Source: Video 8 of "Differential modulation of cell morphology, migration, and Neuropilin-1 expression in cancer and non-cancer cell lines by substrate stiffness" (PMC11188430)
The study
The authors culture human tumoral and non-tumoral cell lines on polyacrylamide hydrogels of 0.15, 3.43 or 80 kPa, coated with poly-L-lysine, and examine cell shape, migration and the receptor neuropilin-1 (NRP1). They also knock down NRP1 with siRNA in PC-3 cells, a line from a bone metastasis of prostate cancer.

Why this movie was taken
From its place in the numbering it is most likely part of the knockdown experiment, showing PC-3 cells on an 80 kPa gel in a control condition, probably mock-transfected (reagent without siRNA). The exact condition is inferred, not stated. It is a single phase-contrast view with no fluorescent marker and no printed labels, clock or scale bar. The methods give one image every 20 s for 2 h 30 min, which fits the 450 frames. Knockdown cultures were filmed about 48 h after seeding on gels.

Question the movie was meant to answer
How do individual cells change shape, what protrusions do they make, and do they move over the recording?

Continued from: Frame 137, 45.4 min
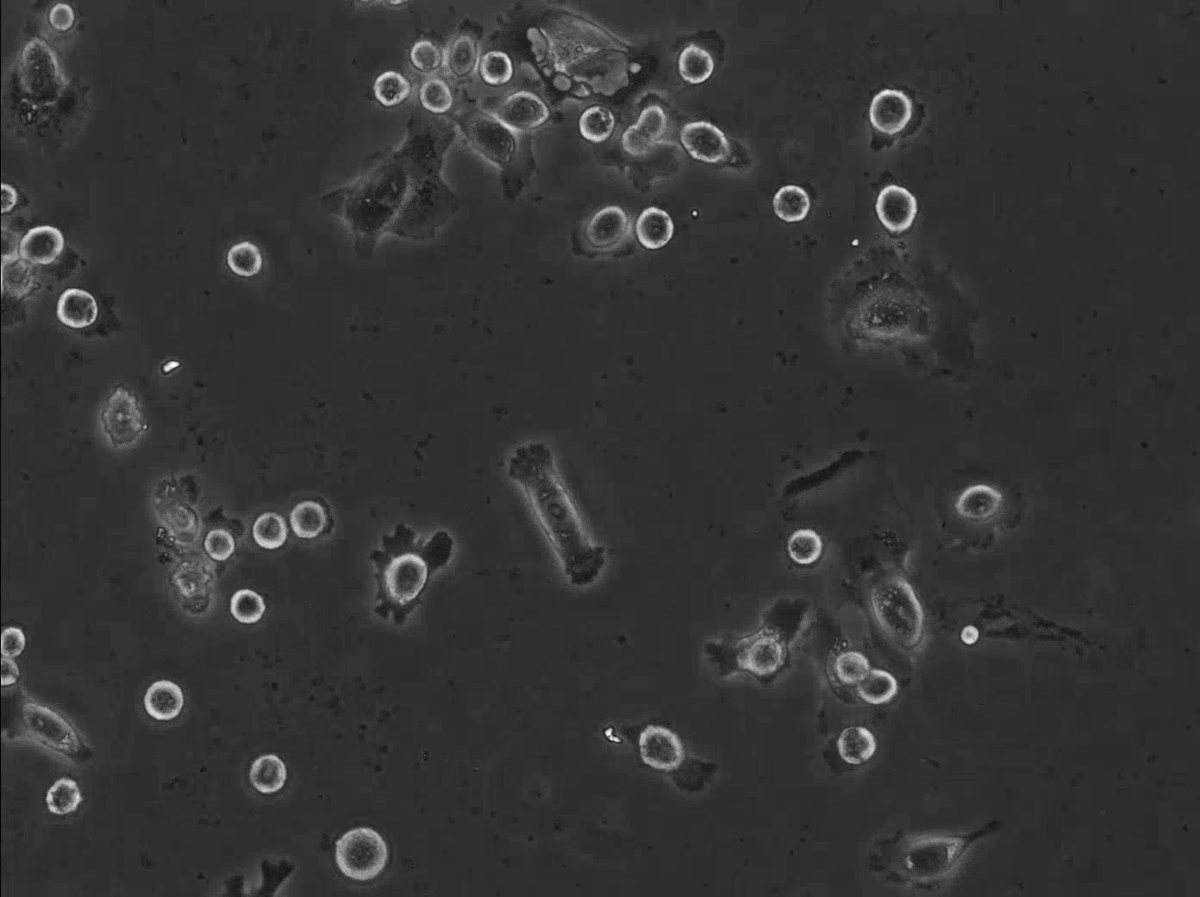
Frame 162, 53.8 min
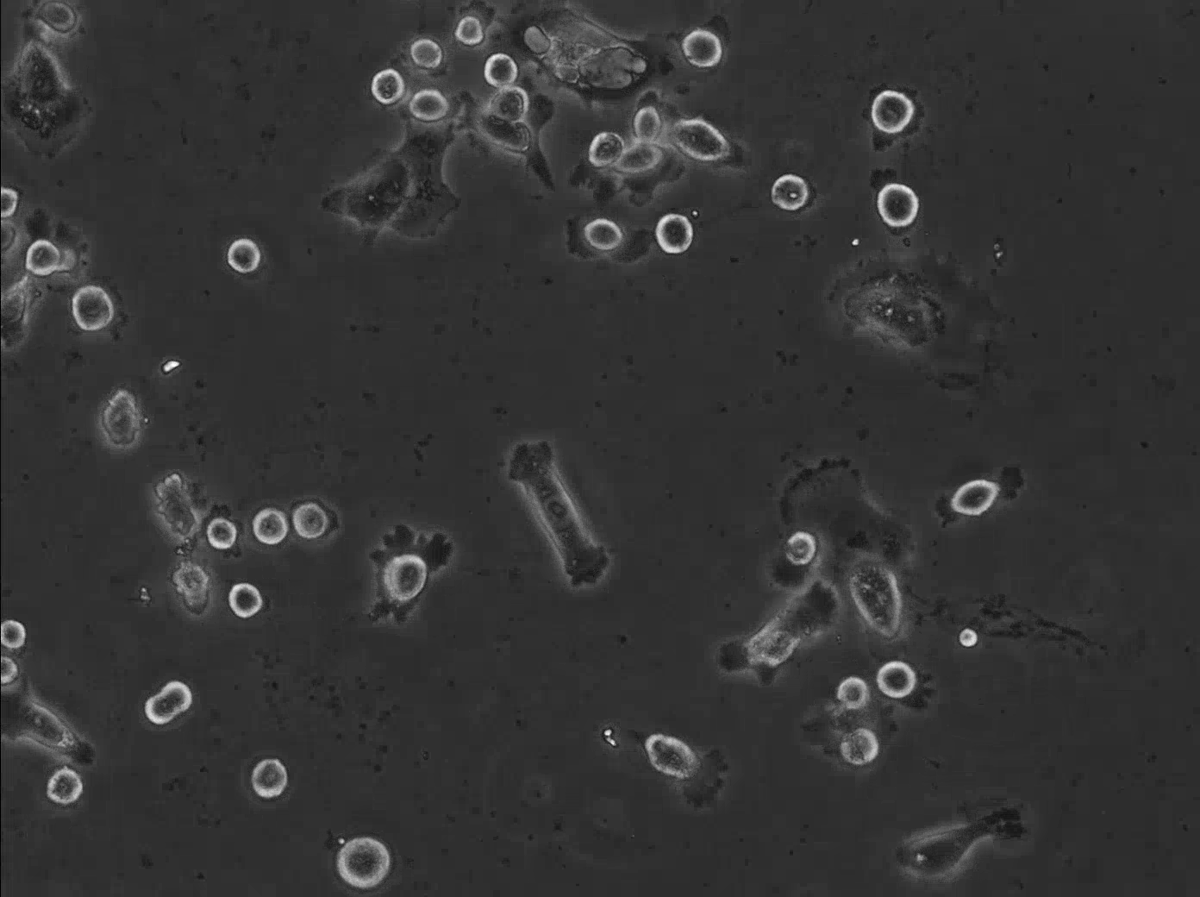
One round cell near the lower left now appears to divide. It stays spherical until about 51 min, is oval by 52.4 min and has a waist by 53.8 min, making two equal lobes. This fits anaphase elongation followed by an actomyosin ring pinching the cell, although chromosomes cannot be seen. So at least one rounded cell was probably mitotic, even though most are probably just weakly spread.

The flat neighbour's detached-looking band bends and breaks into a scalloped arc from 49.4 min, enclosing a faint sheet that leads back to the body. This supports the reading of a lamella rim. The body shifts slightly toward it, but the small rear body barely moves, so the tether may be slack or lost.

Beside it, the granular cell, which recoiled at about 20 min and later rounded up, respreads: a new lamella reaches toward the flat neighbour, and by about 51 min the cell is flat and bipolar. Near the lower right, the former teardrop cell turns round again: its narrow tail opens into a fan and its body stretches toward it, while the lamella it made from its first tail disappears. The central spindle remains anchored.

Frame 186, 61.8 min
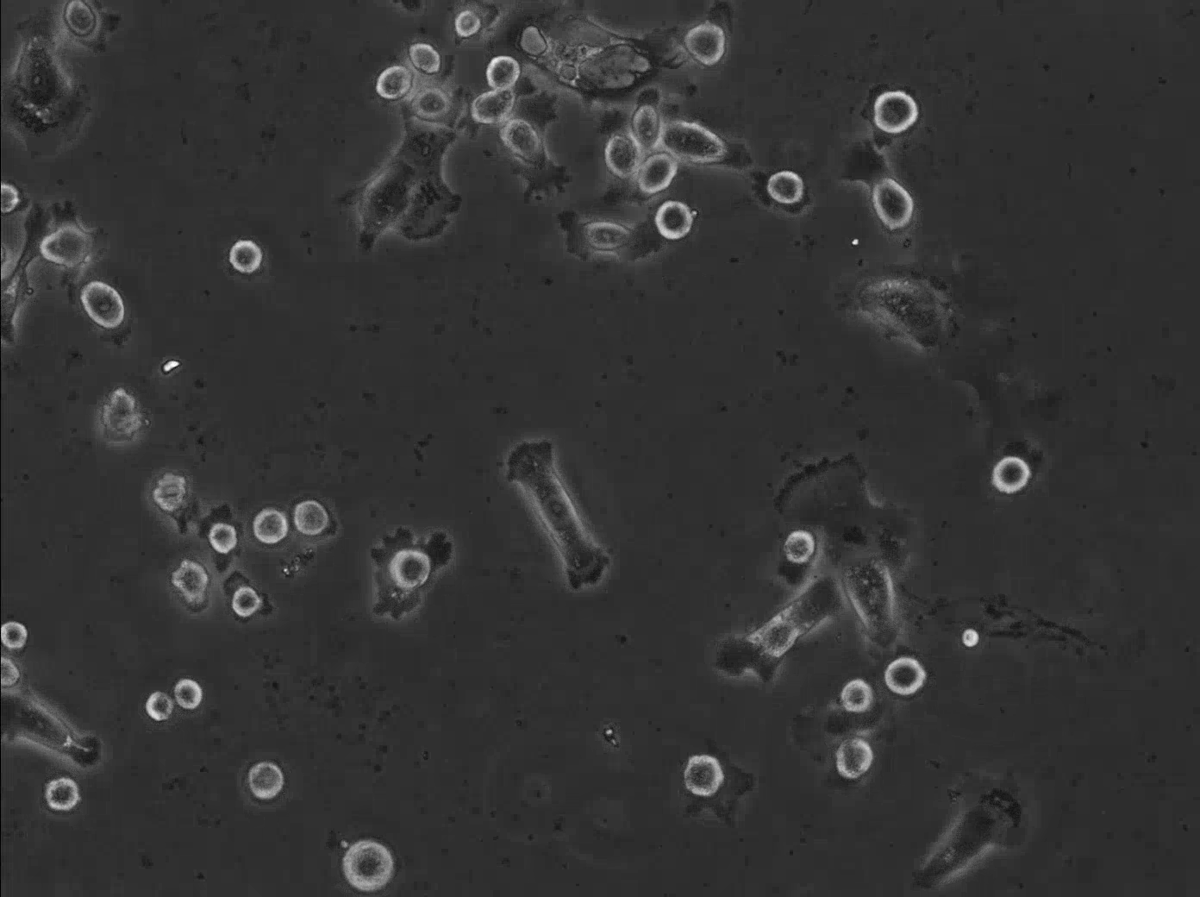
The dividing cell near the lower left completes its pinch: the waist is deep at 55.1 min, and two smaller round daughters are separate by about 57 min, then sit slightly apart. This strongly supports mitosis. Neither daughter has visibly respread by 61.8 min.

The large spreading cell at the right has extended a faint sheet to one side since 55.1 min, and by 59.1 min its tip is close to a spindle cell with lobes at both ends. Between 59.7 and 60.0 min that spindle loses the lobe on its far side and recoils into a sphere. It moves toward the advancing sheet, onto the lamella that faces it, and is about one cell diameter nearer by 61.8 min. Contact repulsion therefore explains this badly; its own tension breaking the weaker end is enough.

A cell below the flat neighbour draws out a thin tail, then loses it by 60.5 min and rounds up toward its lamella: a short step by rear release. The flat neighbour's body thins and lengthens behind an almost stationary scalloped rim, so it spreads rather than travels. The cell with the reversed polarity also flattens behind its widening fan, while the central spindle stays anchored.

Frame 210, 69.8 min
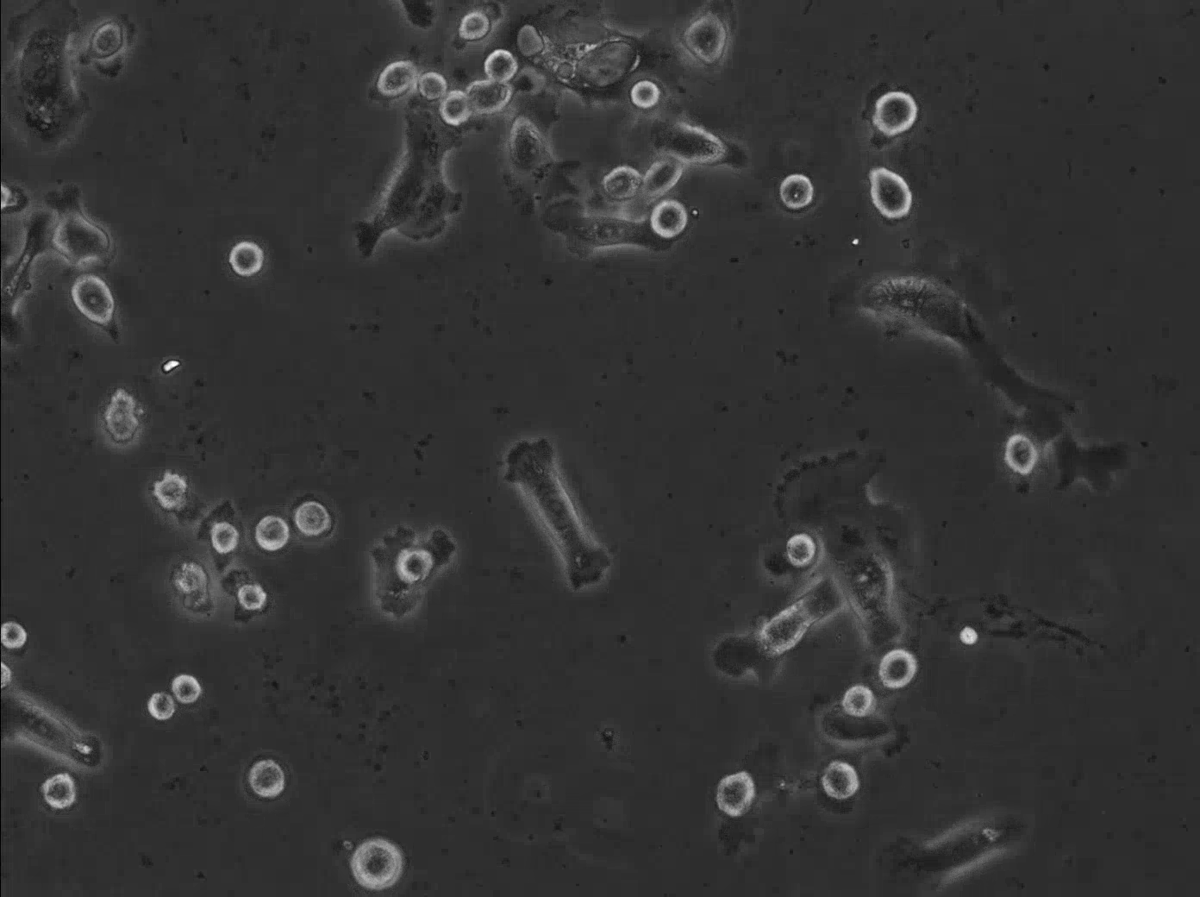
The large spreading cell at the right now concentrates its spreading into one long protrusion. Its faint sheet gathers into a darker, continuous band by about 65.8 min, then advances past the recently rounded spindle and ends in a lobed fan. Actin-driven growth at the tip, with narrowing behind it, probably makes this shape. The cell body stays behind and shows fine striations, perhaps actin bundles or membrane folds, so reach still exceeds travel. At the body's opposite end a small dark crescent has opened since about 64 min, so a second edge persists. The rounded cell turns slightly oval without fleeing, though part of the fan could be its own.

In the upper group, a small cell comes off its larger oval neighbour and rounds by 65.3 min. The larger one then recoils into a sphere between 66.3 and 66.7 min, dropping against another cell rather than away from it. This again fits tension breaking the weaker end better than contact repulsion.

The cell near the lower right reverses again, losing its wide fan as a dark lamella appears at the opposite end. A rounded cell to its left moves a short distance toward its lamella. The daughters remain round and the central spindle anchored.

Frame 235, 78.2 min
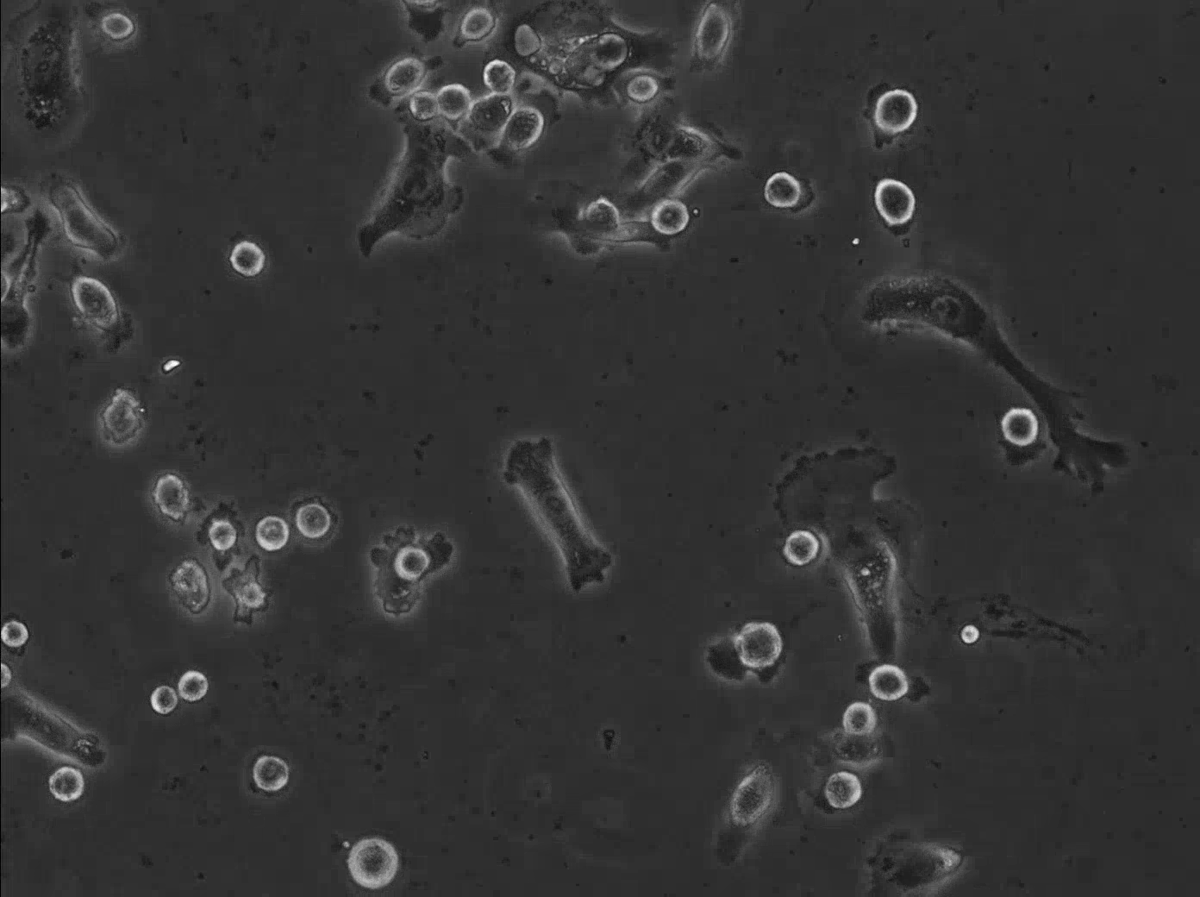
Tension again wins over adhesion where two cells meet. The granular cell, now bipolar and touching the flat neighbour, narrows its inner end by 74.2 min, is free and oval by 75.5 min, and is a sphere by 76.8 min. Its outer lamella survives, so it recoils toward the end that still grips, as it did at about 20 min. Contact repulsion is possible, but this contact had persisted for minutes, so myosin pull outrunning weak adhesion may be enough.

The large spreading cell at the right loses its striations and the faint sheet along one flank, and a nucleus-like oval becomes visible. Its long protrusion is now continuous with a fan split into fingers, while the crescent at the opposite end of the body broadens into a thin sheet, so the cell holds two opposed edges. The rounded cell sits apart on its own small lamella, which makes it likely that the fan belongs to the large cell.

The reversed cell near the lower right pulls in its old end and shifts toward its new lamella, so this reversal yields a short step. A cell to its left elongates and flattens, and one in the upper group rounds up against its cluster after 76.8 min. The daughters remain round and the central spindle anchored.

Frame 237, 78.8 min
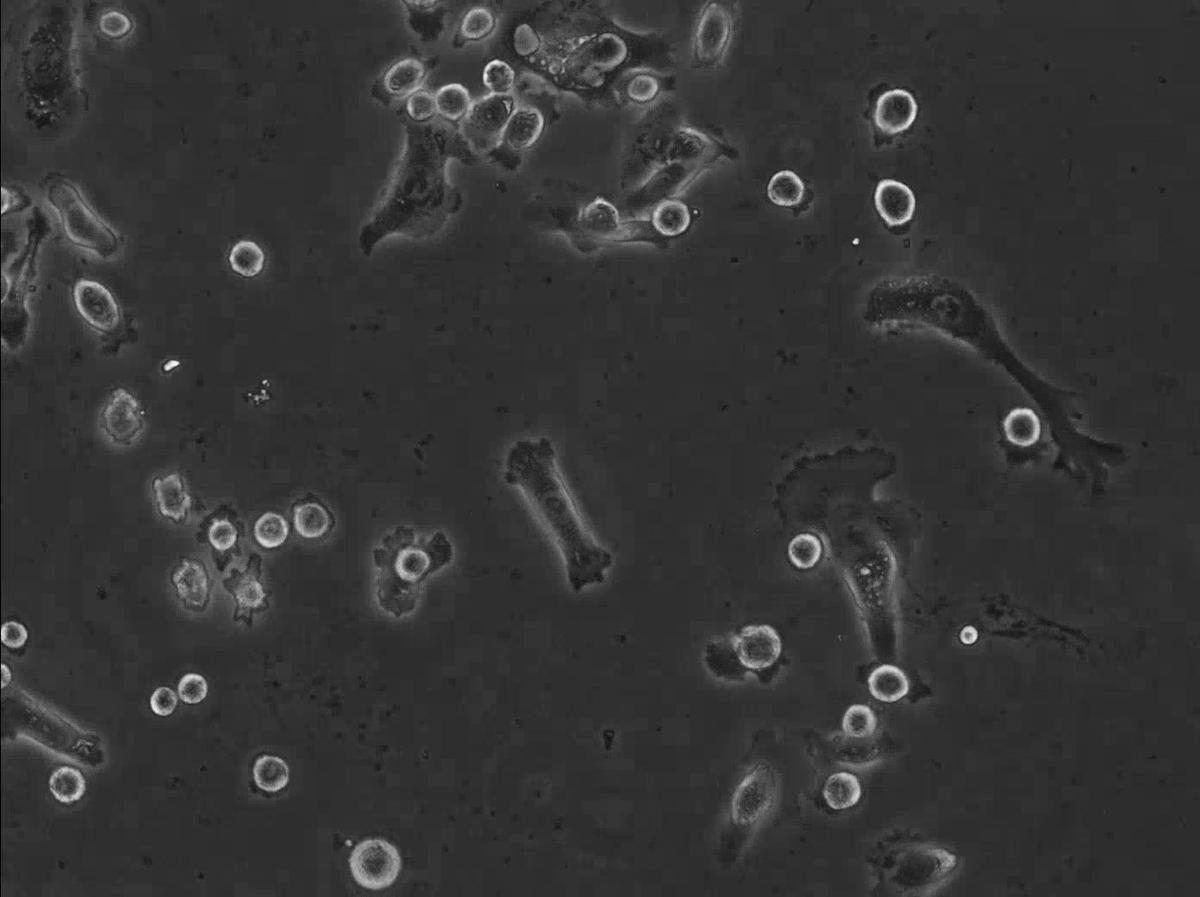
The cells are in a quiet spell: over these 40 seconds, long enough for one of the earlier recoils, none of the well-spread cells visibly loses an end or travels. Adhesions are therefore holding against myosin tension for now, which fits release as an intermittent failure rather than a steady slide.

The granular cell that just rounded beside the flat neighbour stays spherical, so respreading has not visibly begun; earlier in this movie it took minutes. The large cell at the right keeps its long protrusion and fingered fan, the daughters remain round and the central spindle stays anchored.

An oval cell near the left edge looks briefly ragged, then smooth, only because a speckled cluster drifts across its edge; the cell keeps its dark lamella and does not visibly contract. The cluster moves far faster than any cell here, so it is probably floating debris rather than a migrating cell.

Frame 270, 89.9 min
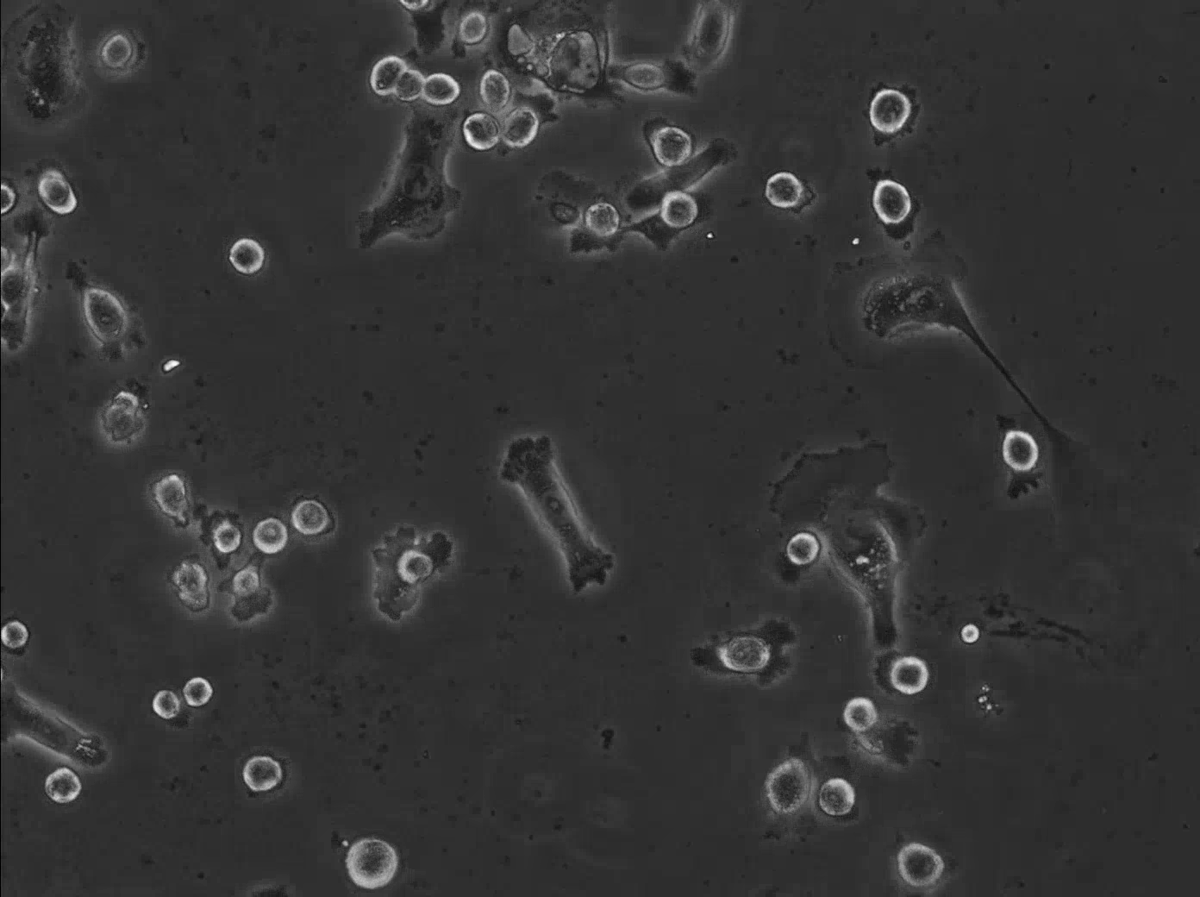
The large cell at the right turns its long protrusion into a tail. The fingered fan fades into a faint sheet by 80.8 min and the shaft thins to a taut strand over the following minutes. The lamella at the opposite end of the body was already open before the fan faded, and from about 84 min it is a broad, very thin sheet with a dark, ruffled rim. The new front therefore did not wait for the old one to withdraw. Two edges competing for actin or membrane tension is possible, but the order alone cannot prove it. The body hardly moves. The rounded cell beside the strand keeps its own small lamella, confirming that the fan was not its own.

The quiet spell ends. One upper-group cell rounds by 80.8 min, the reversed cell near the lower right is a sphere by about 84 min, and a neighbour to its left loses its tail between 86.2 and 88.2 min, shifting toward a round cell, which argues against contact repulsion there.

The granular cell left of the flat neighbour instead respreads: its body flattens into its surviving outer lamella from about 81 min and it forms protrusions at both ends. The flat neighbour and central spindle stay anchored.

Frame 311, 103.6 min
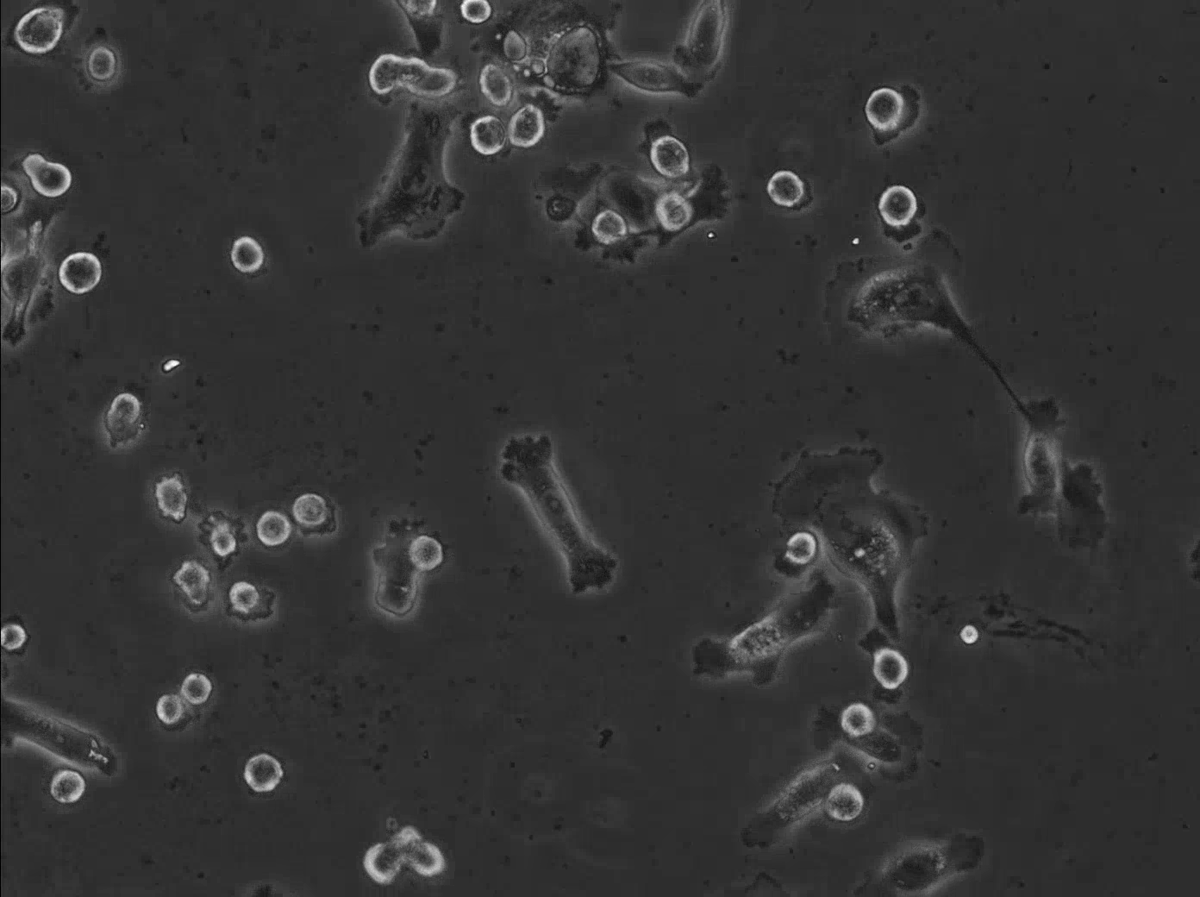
A large round cell at the lower edge now appears to divide, with an unusual third lobe. It has been spherical since about 15 min, becomes a rounded triangle between 97 and 98.9 min, and by 103.6 min has furrowed into two large bright lobes with a smaller one between them. Some 80 minutes of rounding could include a delayed mitosis. Tripolar division is known in cancer cells with extra centrosomes [PMC6422193] and could begin this way. Spindle poles cannot be seen here and the lobes are still joined, so a two-way division with a large bleb is equally possible.

Below and left of the flat neighbour, three cells spread: the granular cell elongates into a spindle by 98.9 min, and two rounded cells below it flatten and stretch. At the left edge, the opposite happens: the oval cell loses both protrusions between 96.9 and 98.9 min and becomes a sphere.

The large cell's change of front now looks incomplete, because a sheet beyond its strand darkens again from 92.2 min. The rounded cell beside it then flattens into a spindle, leaving ownership of the resulting lobed patch uncertain. The earlier daughters remain round and the central spindle anchored.

